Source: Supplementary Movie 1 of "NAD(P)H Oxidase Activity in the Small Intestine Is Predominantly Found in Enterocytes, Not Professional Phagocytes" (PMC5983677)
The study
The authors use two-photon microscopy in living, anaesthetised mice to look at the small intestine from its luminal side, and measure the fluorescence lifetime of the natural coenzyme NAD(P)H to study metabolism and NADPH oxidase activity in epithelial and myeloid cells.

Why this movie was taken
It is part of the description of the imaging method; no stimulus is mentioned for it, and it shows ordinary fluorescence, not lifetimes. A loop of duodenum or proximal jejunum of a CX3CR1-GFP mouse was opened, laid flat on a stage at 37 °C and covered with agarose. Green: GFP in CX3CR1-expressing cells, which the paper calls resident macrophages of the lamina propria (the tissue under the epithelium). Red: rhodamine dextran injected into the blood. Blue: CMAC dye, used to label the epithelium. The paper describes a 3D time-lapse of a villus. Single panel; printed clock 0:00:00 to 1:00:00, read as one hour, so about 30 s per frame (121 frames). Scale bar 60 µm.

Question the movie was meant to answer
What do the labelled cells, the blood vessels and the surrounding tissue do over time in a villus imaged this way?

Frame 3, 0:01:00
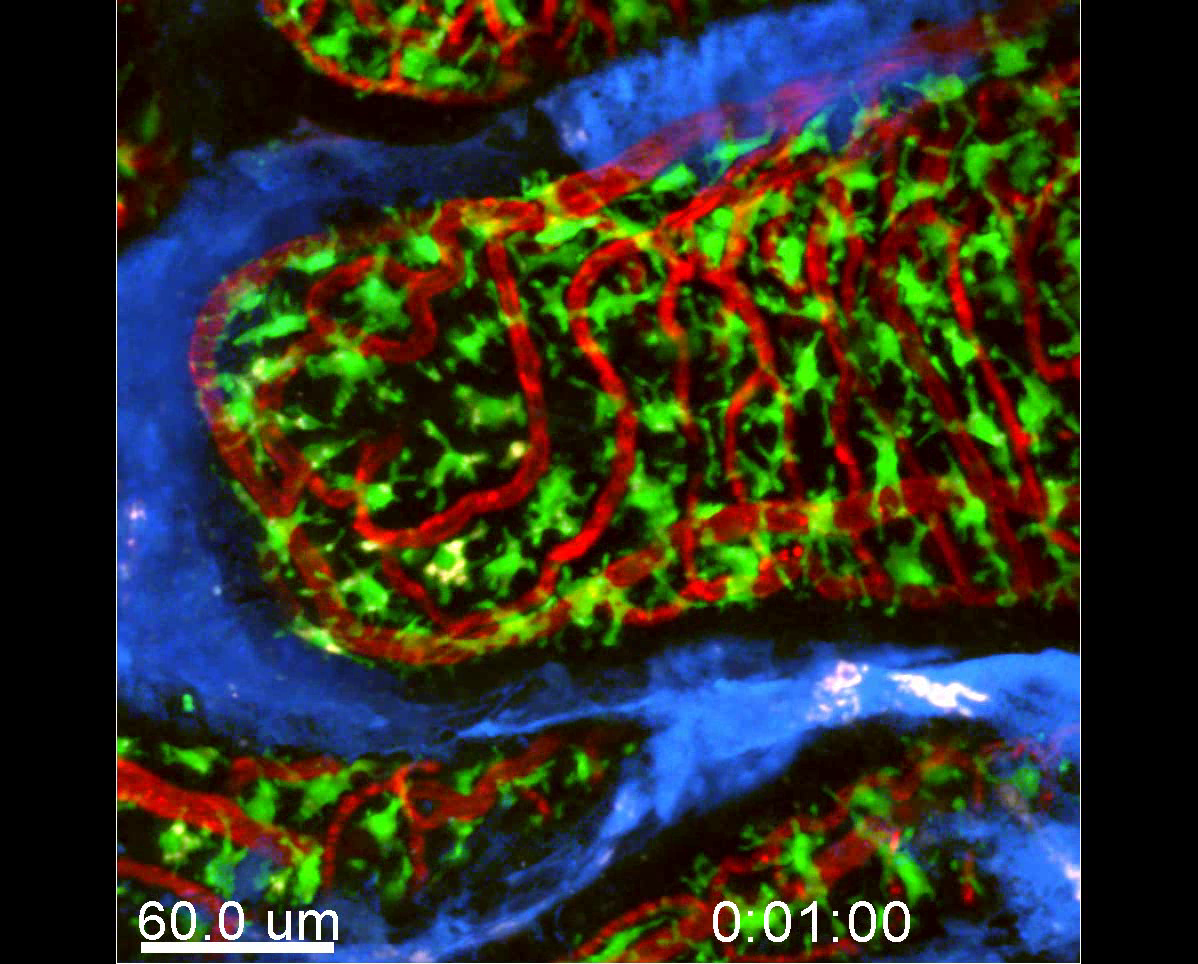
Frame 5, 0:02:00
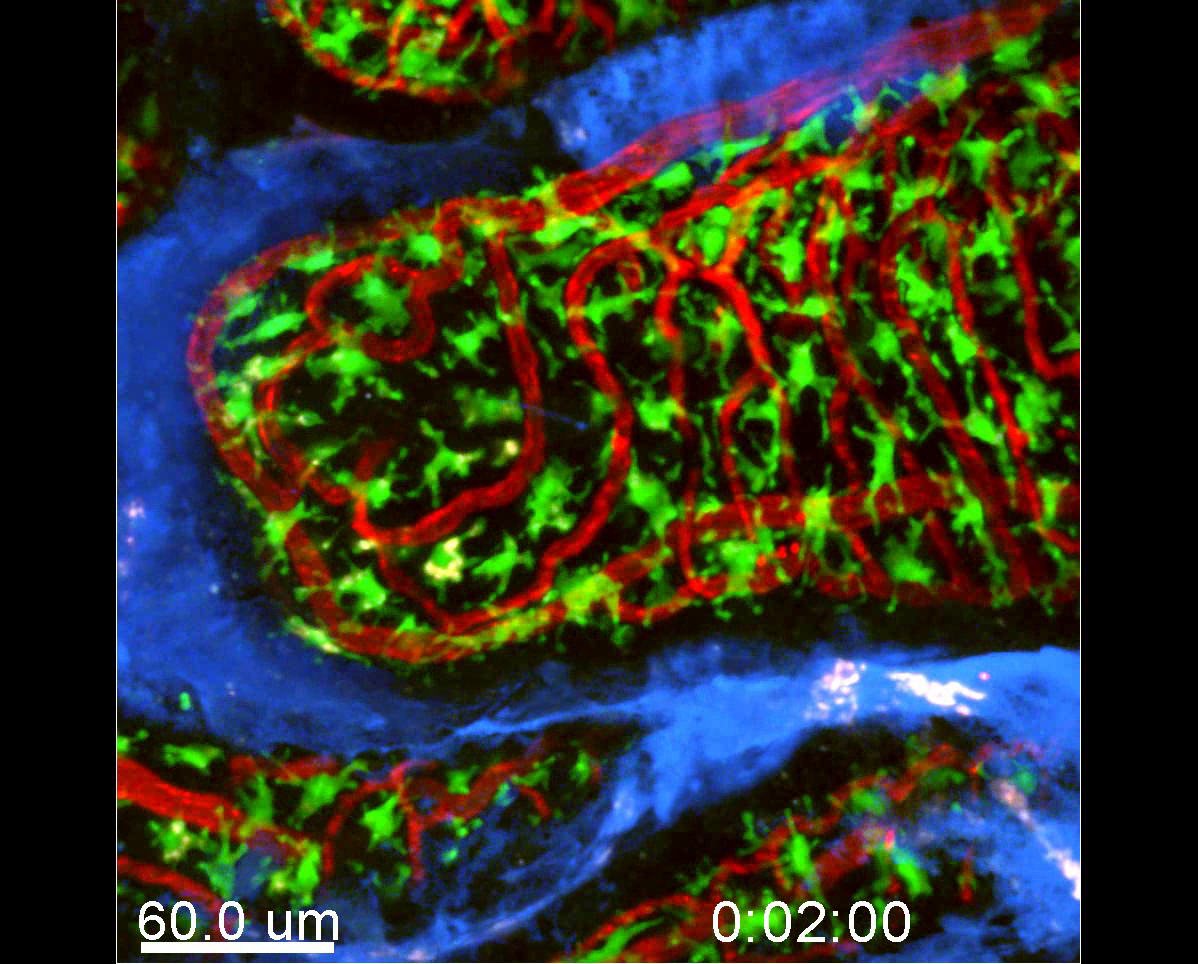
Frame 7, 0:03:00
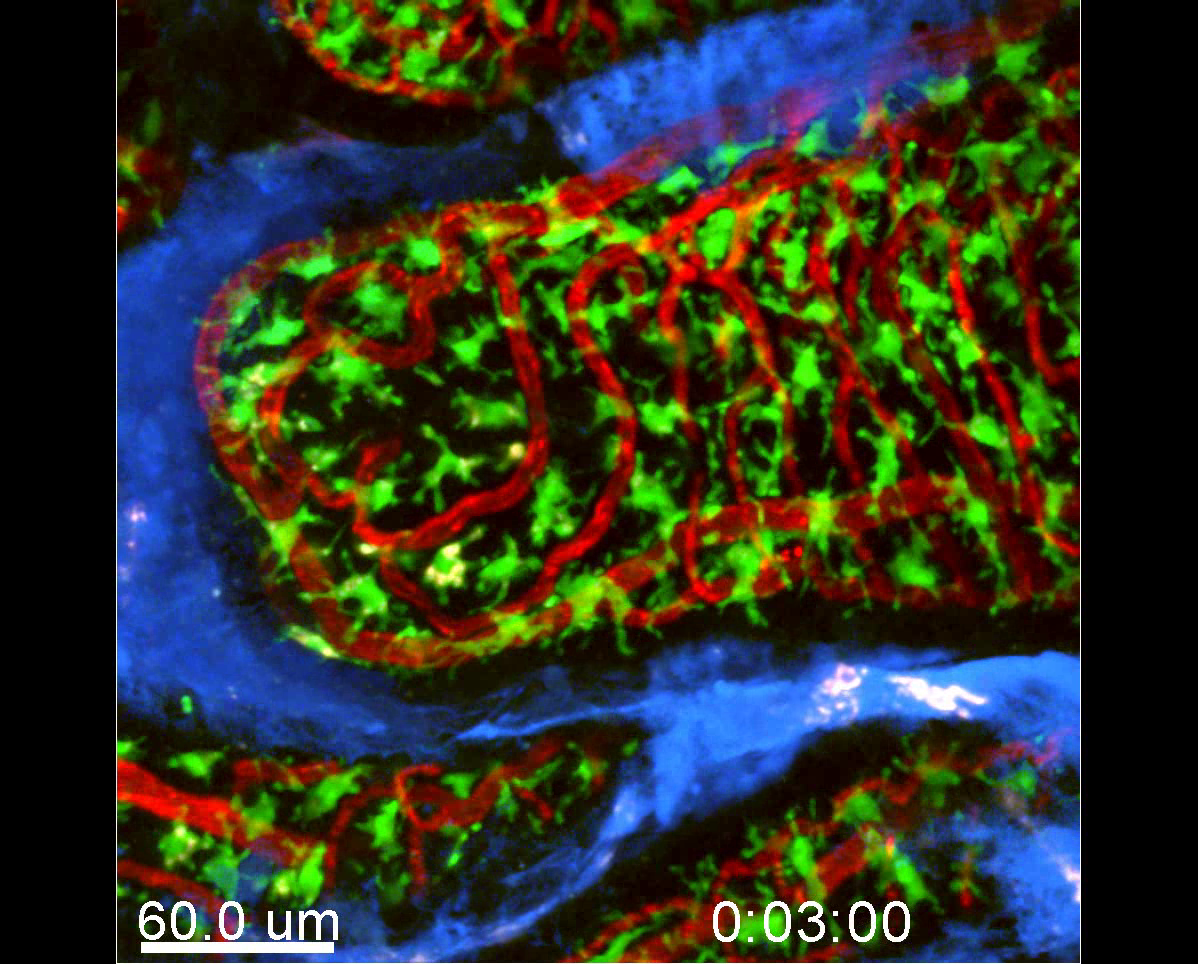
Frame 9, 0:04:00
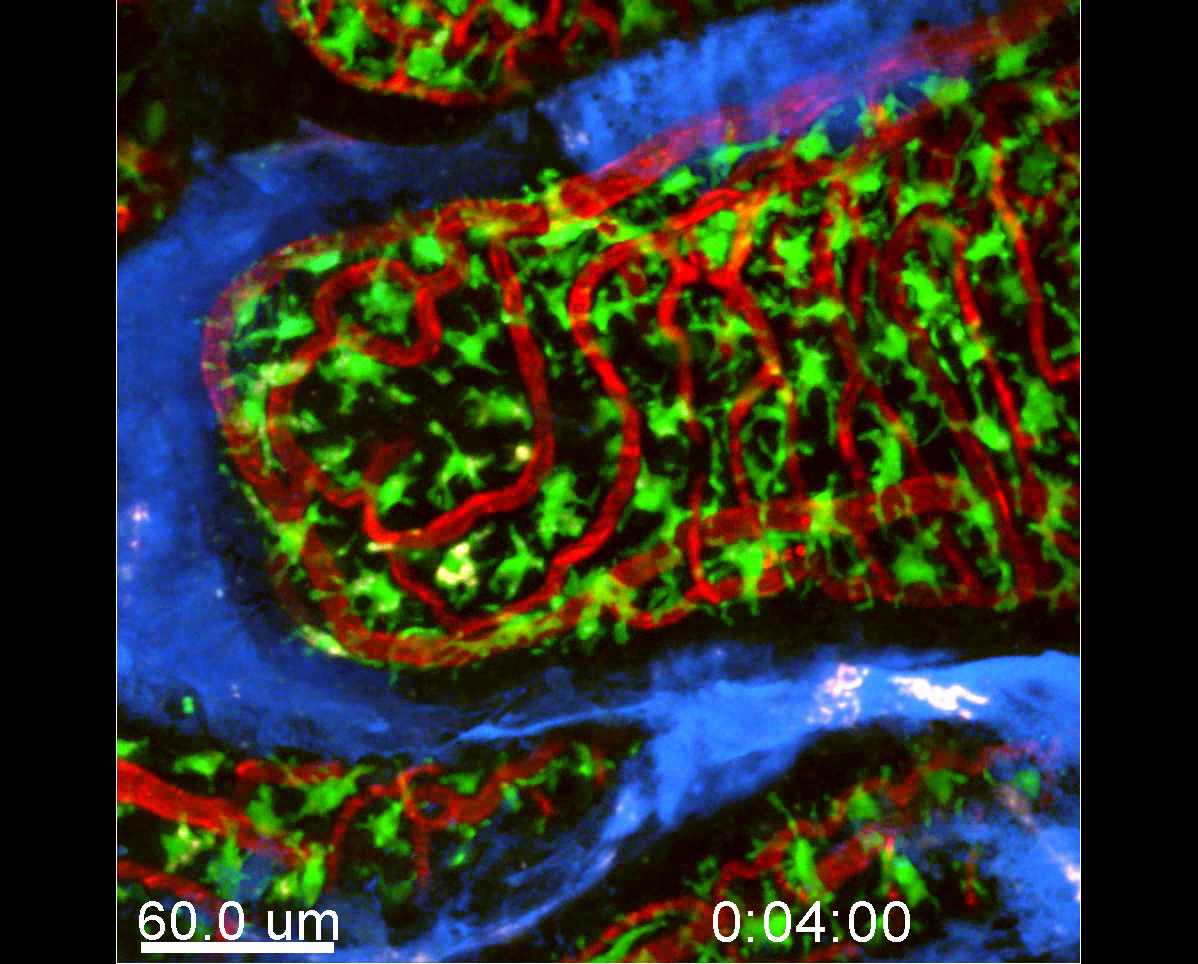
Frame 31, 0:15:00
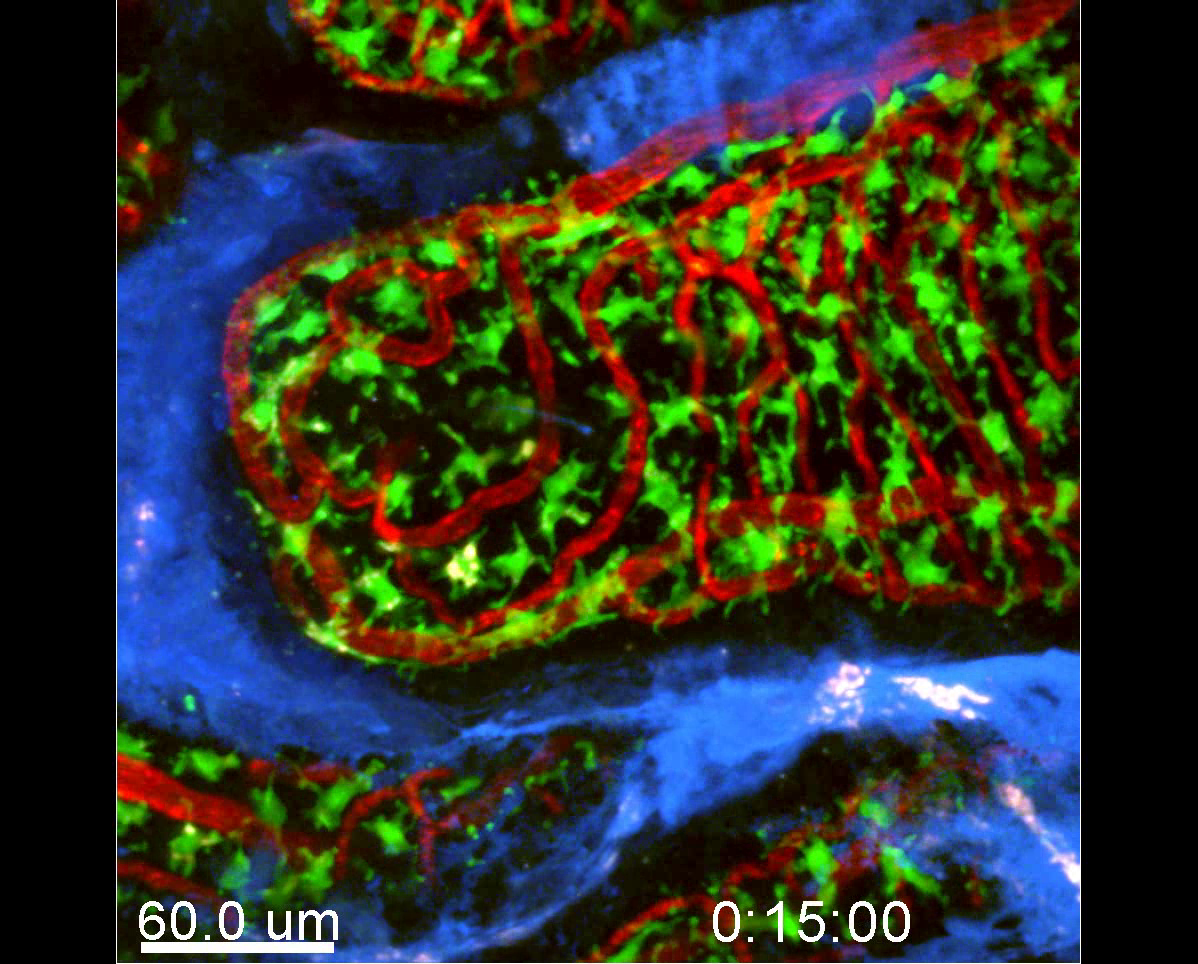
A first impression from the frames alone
The slow creep may be ratcheted by the 4-minute rhythm, with abrupt resets in place of a smooth oscillation. The kymograph shows the CMAC edge as a run of scallops about 8 frames apart, and several end in an abrupt drop. There is a sharp step near frame 31, when the tip slips 2–3 µm. Later block-like changes in the CMAC fall near frames 93, 101 and 109, again about 8 frames apart. The late slips in the notes (54–55 and 58–59 min) have the same spacing. Inference: slow loading followed by quick release (stick-slip under agarose, a thermostat or pump cycle, or a gut contraction) could drive a one-way displacement in steps. The notes treat rhythm and creep as separate overlapping movements; coupling them would be new.

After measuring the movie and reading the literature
Four-minute wobble does not visibly ratchet the creep
In this one-hour film of a living mouse gut, the whole picture wobbles smoothly by about half a micrometre every 3.9 minutes while the villus slides slowly past the material around it; no stepping of the slide by the wobble was detected, and the sudden jumps of the blue edge are much larger than the movement of the material itself.

The question is whether the slow slide of the villus toward its base is loaded and released by the four-minute rhythm, like a ratchet. Three needed tests cannot be run: there is no temperature or stage log, no depth stack, and no second movie or relaxant. Everything below concerns one field in one mouse.

The rhythm is real. Its period is 3.94 min, with a cycle CV of 3% after band-pass filtering. Vertical motion carries it in 130 of 131 patches, all within 30 degrees of the lumen's phase; horizontal motion in 110, of which 105 are in phase. The field, including luminal material and neighbouring villi, moves almost as one body. The motion is smooth: no rhythmic patch has a second harmonic of 0.4 or more of the fundamental, where a synthetic sawtooth gives 0.51. Horizontal and vertical motion are nearly a quarter-cycle apart, tracing a small loop, unlike simple load and release.

The creep is different. Tissue moves 18.9 um past the lumen in the hour, 1.8-4.4 um in each ten minutes. Raw tissue looks stepped because an oscillation added to a drift bunches forward motion into half the cycle; the lumen shows the same pattern. With lumen motion removed, 0 of 58 tissue patches, including 0 of 15 at the tip, are step-locked, and the largest step in each of 14 cycles falls at scattered phases. The pooled step-locked fraction is 0.12 (95% 0.00-0.25), inside its null, while synthetic creep with 30% locked steps was detected. Against this reading, 5 of 58 patches keep a small horizontal rhythm and the tip's pooled interval is wide, so weak coupling is not excluded.

The first reader was right that the blue edge drops abruptly and in rhythm: the eight largest drops up to frame 64 all fall at phase 0.63-0.89. But the edge swings 1.9-3.6 um while blue texture beside it swings about half a micrometre, and the later falls at frames 93, 101 and 109 are patches of blue fading in place and partly returning. The likely cause, inferred and untested, is a sloping sheet dipping in and out of a finite stack that was then flattened.

The driver of the wobble is unknown. Heater or stage cycling suits a regular, near-rigid motion of a loop glued to a heated stage; distant gut contraction remains possible.

The paper's Figure 1c shows five stills and measures no motion; Figures 2a, 3a and 6 concern lifetimes. The nearest paper opened, a review of intravital motion artefacts, covers such movement generally. The coupling claim is not supported, and biological interest is low.

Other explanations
RATCHET / STICK-SLIP (about 5%). For: all 8 largest edge drops fall in one third of the cycle; raw tissue advances mostly in one half-cycle (folded x steps +0.3 to +0.5 against -0.03 to -0.27 um). Against: lumen shows the same half-cycle pattern with little net drift; after subtraction 0 of 58 patches are step-locked. The 0.82 'step-locked' fraction of raw lumen x is the oscillation divided by a small drift, not a ratchet.
WEAK OR TIP-ONLY COUPLING (about 10%). For: 5 of 58 patches keep a residual x rhythm (under 1 expected by chance if independent); x amplitude is larger in lower tip tissue (0.6-0.7 against about 0.4 um); tip interval wide (0.19, -0.13 to 0.56). Against: 0 of 15 tip patches step-locked; tip estimate inside its null (0.38); a residual rhythm is back-and-forth motion, not one-way stepping.
GUT CONTRACTION as driver. For: minute-scale contraction clusters exist in mouse gut (PMC7817771). Against: near-rigid field including lumen, cycle CV 3%, smooth small loop. Distant contraction carrying the glued loop is not excluded.
REAL LOCAL SLIP OF THE BLUE RIM alone (about 15%, instead of projection). For: sharp drops. Against: adjacent texture does not follow. Untested without z-stacks.
TRACKER OR SPLICE ARTEFACT. Against: all consecutive frames differ; patches agree. 
TEMPERATURE-DEPENDENT BRIGHTNESS: may contribute to the 1.4-5.3% intensity rhythm, not tested.

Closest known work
Nearest opened: PMC7187339 (passages), review of multiphoton intravital motion artefacts; gut peristalsis causes unpredictable, high-amplitude movement despite restraint. Same: residual motion in exteriorised gut. Differs: no regular 4-min near-rigid loop in passages read.
PMC6037484 (passages): Galene motion correction; slow drift coexisting with faster physiological motion (0.2-5 Hz). Differs: much faster rhythm.
PMC3543396 (passages): non-uniform drift in myenteric plexus imaging. Differs: no minute rhythm or coupling.
PMC7817771 (passages): minute-rhythm contraction clusters in ex vivo mouse intestine. Differs: propagating contraction of whole gut, not submicrometre wobble of an opened glued loop.
PMC10022679 Fast4DReg: search opening only, not opened.
Searches for thermostat-driven drift gave no direct match. Left as new: only the description of a regular 3.94-min wobble in this one movie; the coupling, which was the claimed novelty, is not found.

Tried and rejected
First tracker: base patch froze at the margin and top villus clipped in y; replaced by a 131-patch grid (summary crashed; redone). Ranking fold amplitude among periods was a weak test (a half-size synthetic staircase ranked only 0.92); replaced by step-locked regression with null, bootstrap and synthetic controls and per-patch and per-cycle counts. Blue in the top patch gave no usable waveform (R2 0.06, second-harmonic ratio 0.70), and one blue-texture patch had a ratio of 0.45 in x: both go against a uniformly clean sinusoid, but are noisy. Raw folds cannot test ratcheting, because the oscillation dominates them.

